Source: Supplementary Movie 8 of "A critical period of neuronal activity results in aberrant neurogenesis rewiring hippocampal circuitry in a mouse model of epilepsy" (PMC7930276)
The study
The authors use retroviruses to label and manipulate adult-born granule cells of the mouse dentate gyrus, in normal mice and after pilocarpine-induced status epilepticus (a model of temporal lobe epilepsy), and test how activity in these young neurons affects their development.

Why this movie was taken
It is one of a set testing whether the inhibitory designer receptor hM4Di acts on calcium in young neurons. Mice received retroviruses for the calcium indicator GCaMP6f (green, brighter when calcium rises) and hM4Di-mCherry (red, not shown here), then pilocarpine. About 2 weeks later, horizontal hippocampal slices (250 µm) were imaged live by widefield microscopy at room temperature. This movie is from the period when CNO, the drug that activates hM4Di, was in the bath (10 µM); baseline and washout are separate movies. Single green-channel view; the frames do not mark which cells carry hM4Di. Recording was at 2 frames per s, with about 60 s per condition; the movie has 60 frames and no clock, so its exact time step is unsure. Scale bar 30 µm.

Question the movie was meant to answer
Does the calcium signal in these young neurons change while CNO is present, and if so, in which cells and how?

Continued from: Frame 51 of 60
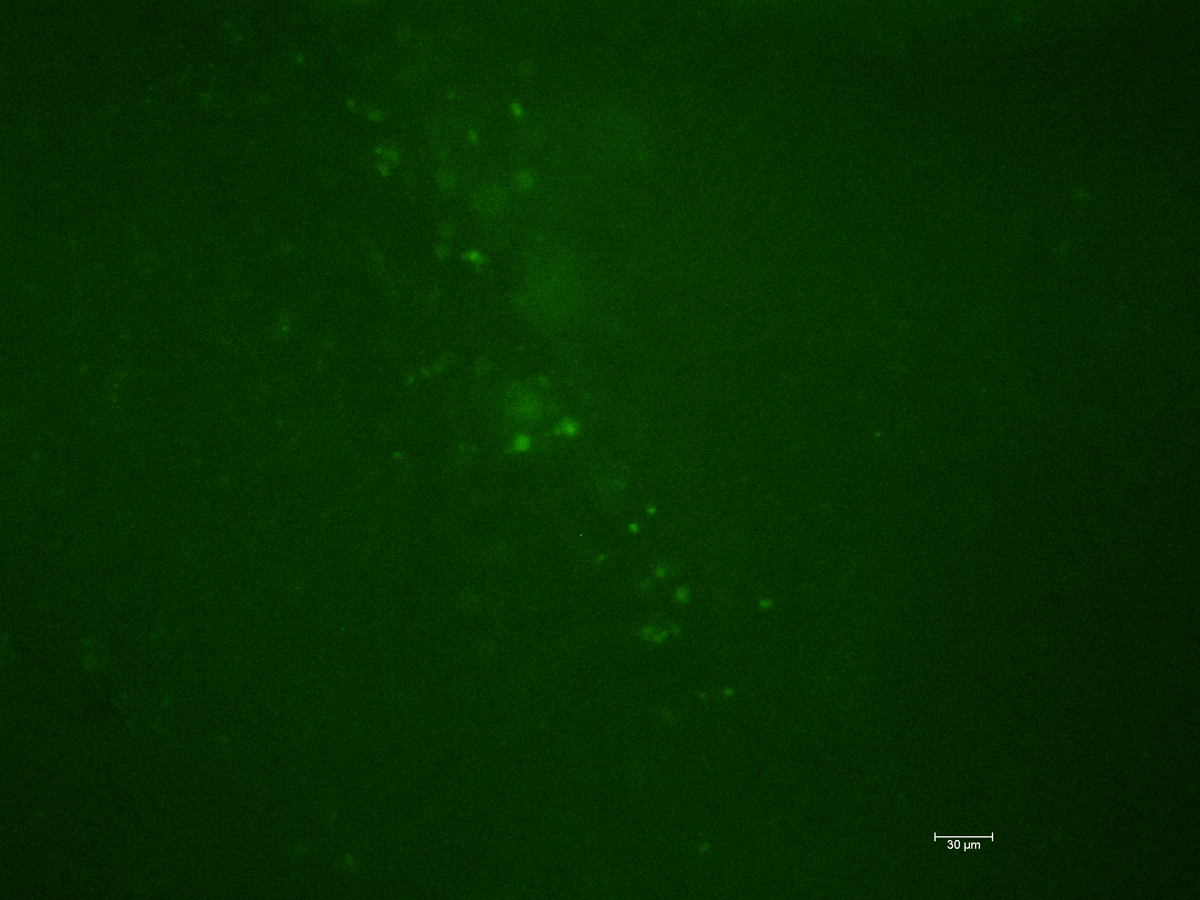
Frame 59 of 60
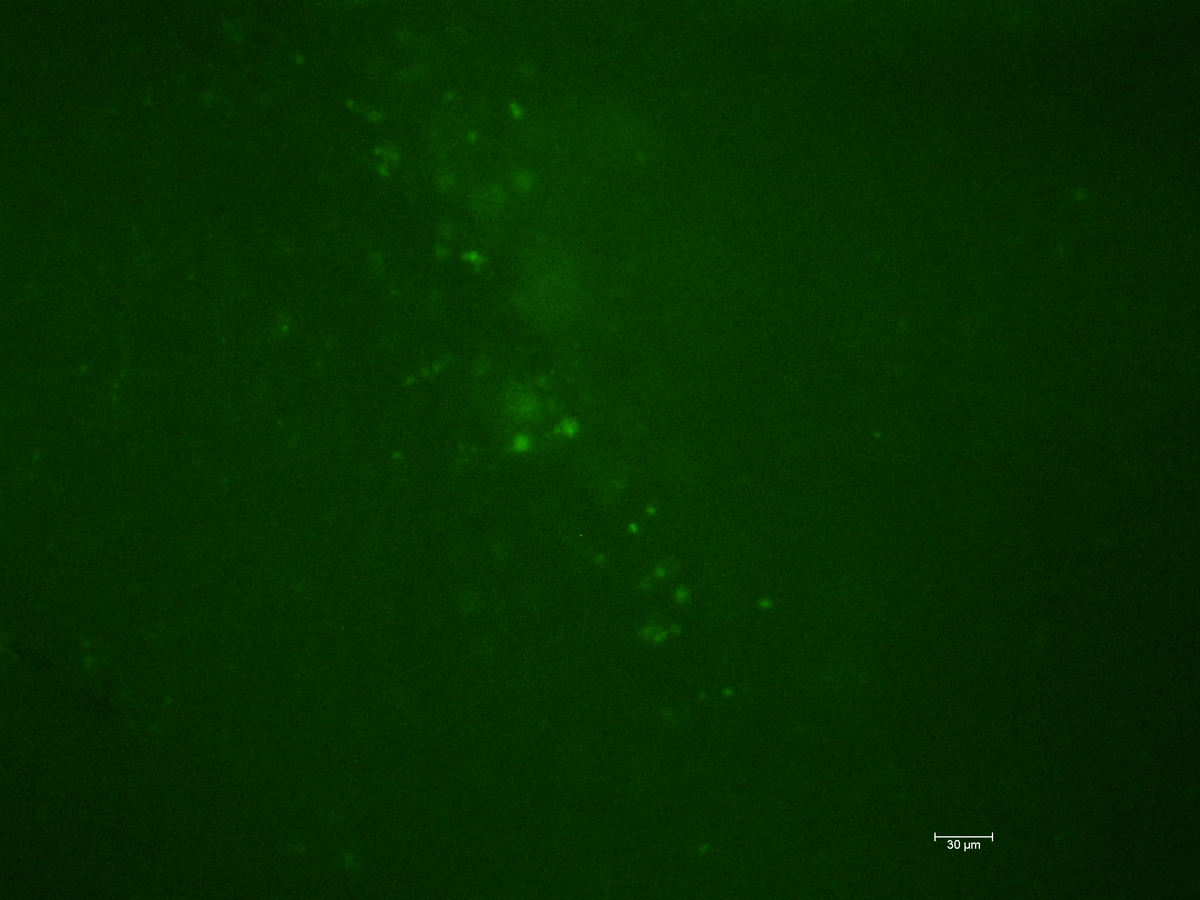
The bright neuron with the basal process resumes its calcium rhythm. After the missed beat it rebounds at once by about a third, then alternates again with each rise about two frames apart, the soma and process moving together. The high and low frames have swapped places relative to the previous run, so the pause reset the rhythm. Regular bursts or an intrinsic membrane oscillation would do this; a fixed camera or encoding pattern would not. The neighbouring bright soma stays nearly level.

The two neurons that cleared calcium early still do not fire, now for roughly 20 to 40 s, and no other cell shows a transient.

Taken together, the movie shows three neurons with calcium changes under CNO: two that clear a load at the start and then fall silent, and one that keeps cycling. Silence in the two fits hM4Di restraining them, and persistence in the third fits a cell without the receptor, yet neither identity is marked. Matching each soma to its mCherry signal, and to its own baseline and washout activity, would test this.

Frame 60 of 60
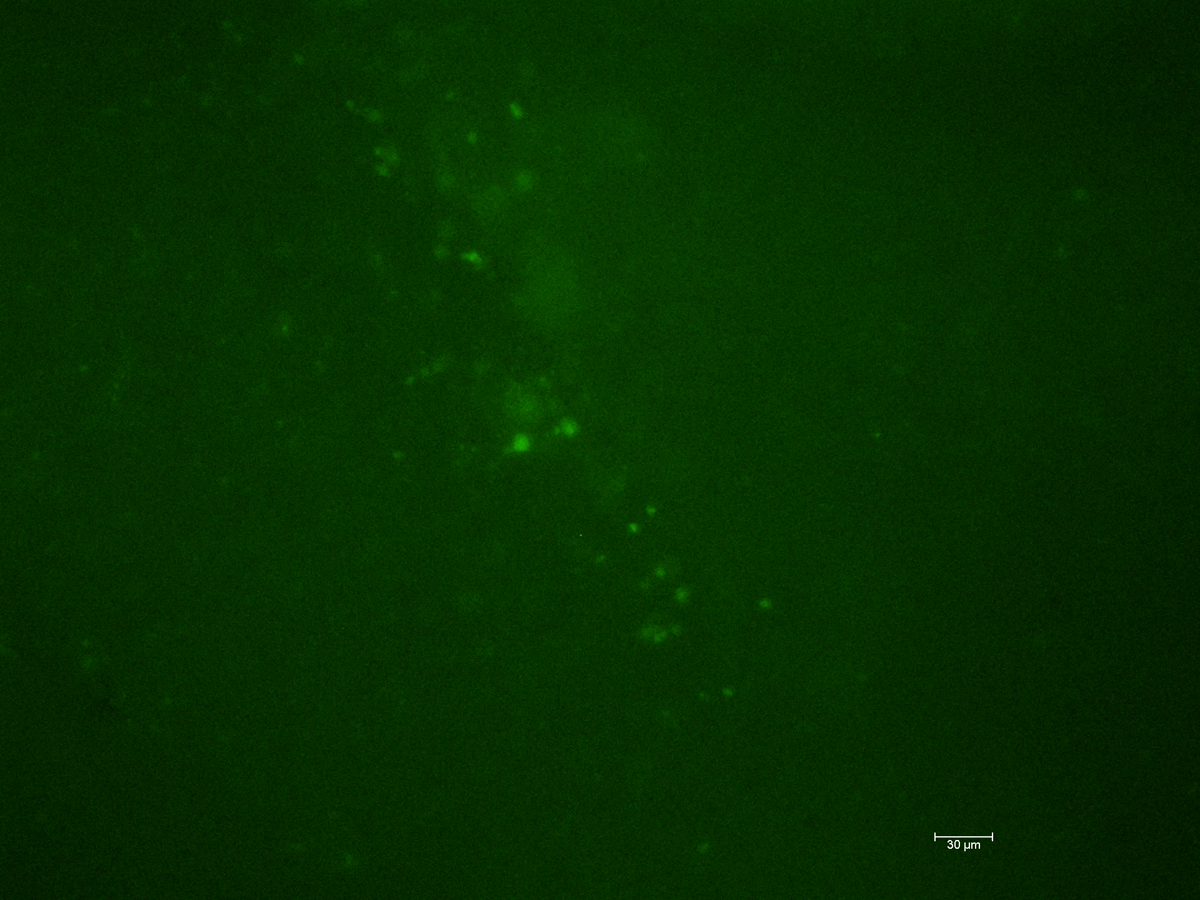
The bright neuron with the basal process takes one more upswing as the recording stops. Its soma brightens by about a fifth and its process roughly doubles from the low point one frame earlier, while its partner does not change. The level it reaches lies inside the range it has been cycling through, so this is the next beat of its ongoing rhythm and not the onset of a new transient.

The cell is thus neither inert nor simply overfilled: it can raise and lower its calcium repeatedly with CNO present. That would not show that hM4Di fails, because the cell may not carry the receptor.

The two early-active cells and the small bodies along the band show no renewed activity.

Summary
Adult-born granule cells, tagged by retrovirus while their progenitors divided, report calcium through GCaMP6f. Depolarisation admits calcium through voltage-gated channels, and pumps and exchangers clear it. CNO should restrain hM4Di carriers through Gi/o, but how in young neurons is uncertain: in neonatal CA1 cells it blocked transmitter release without somatic hyperpolarisation (PMC11489827).

Three neurons change. The first, mid-band, is already falling in frame 1 and reaches rest by about frame 9 (4 to 8 s, allowing 0.5 to 1 s per frame). The second, at the band's end, holds high calcium through frame 6, halves within three frames, then drains slowly until about frame 33. Neither fires again. The third, one of the bright pair, has a short basal process. It shows brief dips and peaks early, and from about frame 36 its soma and process rise and fall roughly every second frame, by 10 to 20%, to the end. Its partner and the other labelled cells show no clear transient.

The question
Yes, in a cell-specific way. With CNO present, two neurons fall silent after an initial load while one keeps cycling.

Companion movies show the same field; by their order, Movie 7 is probably baseline and Movie 9 washout. In Movie 7 the first neuron begins already falling and then produces four more transients, with gaps of at most about 17 frames; under CNO it stays silent for over 50 frames. In Movie 9 it gives several small rises. A fourth neuron, between the first cell and the band's upper part, has a few small transients in Movie 7, none under CNO, and two larger ones in Movie 9. The cycling neuron fluctuates in all three and is not calmed by CNO. This pattern fits reversible inhibition of the first and fourth neurons as hM4Di carriers and sparing of the third. It does not prove it: carriers are unmarked, each condition is one short recording, and focus and overall signal differ in Movie 9. The second neuron is active only under CNO.

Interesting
First, one neuron sustains a calcium rhythm that CNO does not stop. When a rise is missed at frame 51, calcium falls further and the rhythm restarts with its phase shifted. Repeated bursts or intrinsic oscillations could drive it; very immature rat granule cells oscillate through T-type calcium and BK channels (PMC7084234). I am confident that it fluctuates, less of the cause, and the true rate may be faster than the sampling shows. Faster imaging with patch clamp and T-type or sodium channel block would test this.

Second, the first neuron is already clearing calcium at the first frame of both Movie 7 and this movie, and so is a cell in another field (Movie 6). Switching on the light may itself excite some cells, so an early transient under CNO may overstate spontaneous activity. Chance is possible, and Movie 9 lacks it. Recording through illumination onset would help.

Third, the second neuron keeps a plateau, drops quickly, then drains slowly, its processes clearing before its soma. Prolonged firing followed by mitochondrial calcium release could explain this. Confidence in the shape is high, in the cause low. Blocking mitochondrial calcium release should shorten the tail.

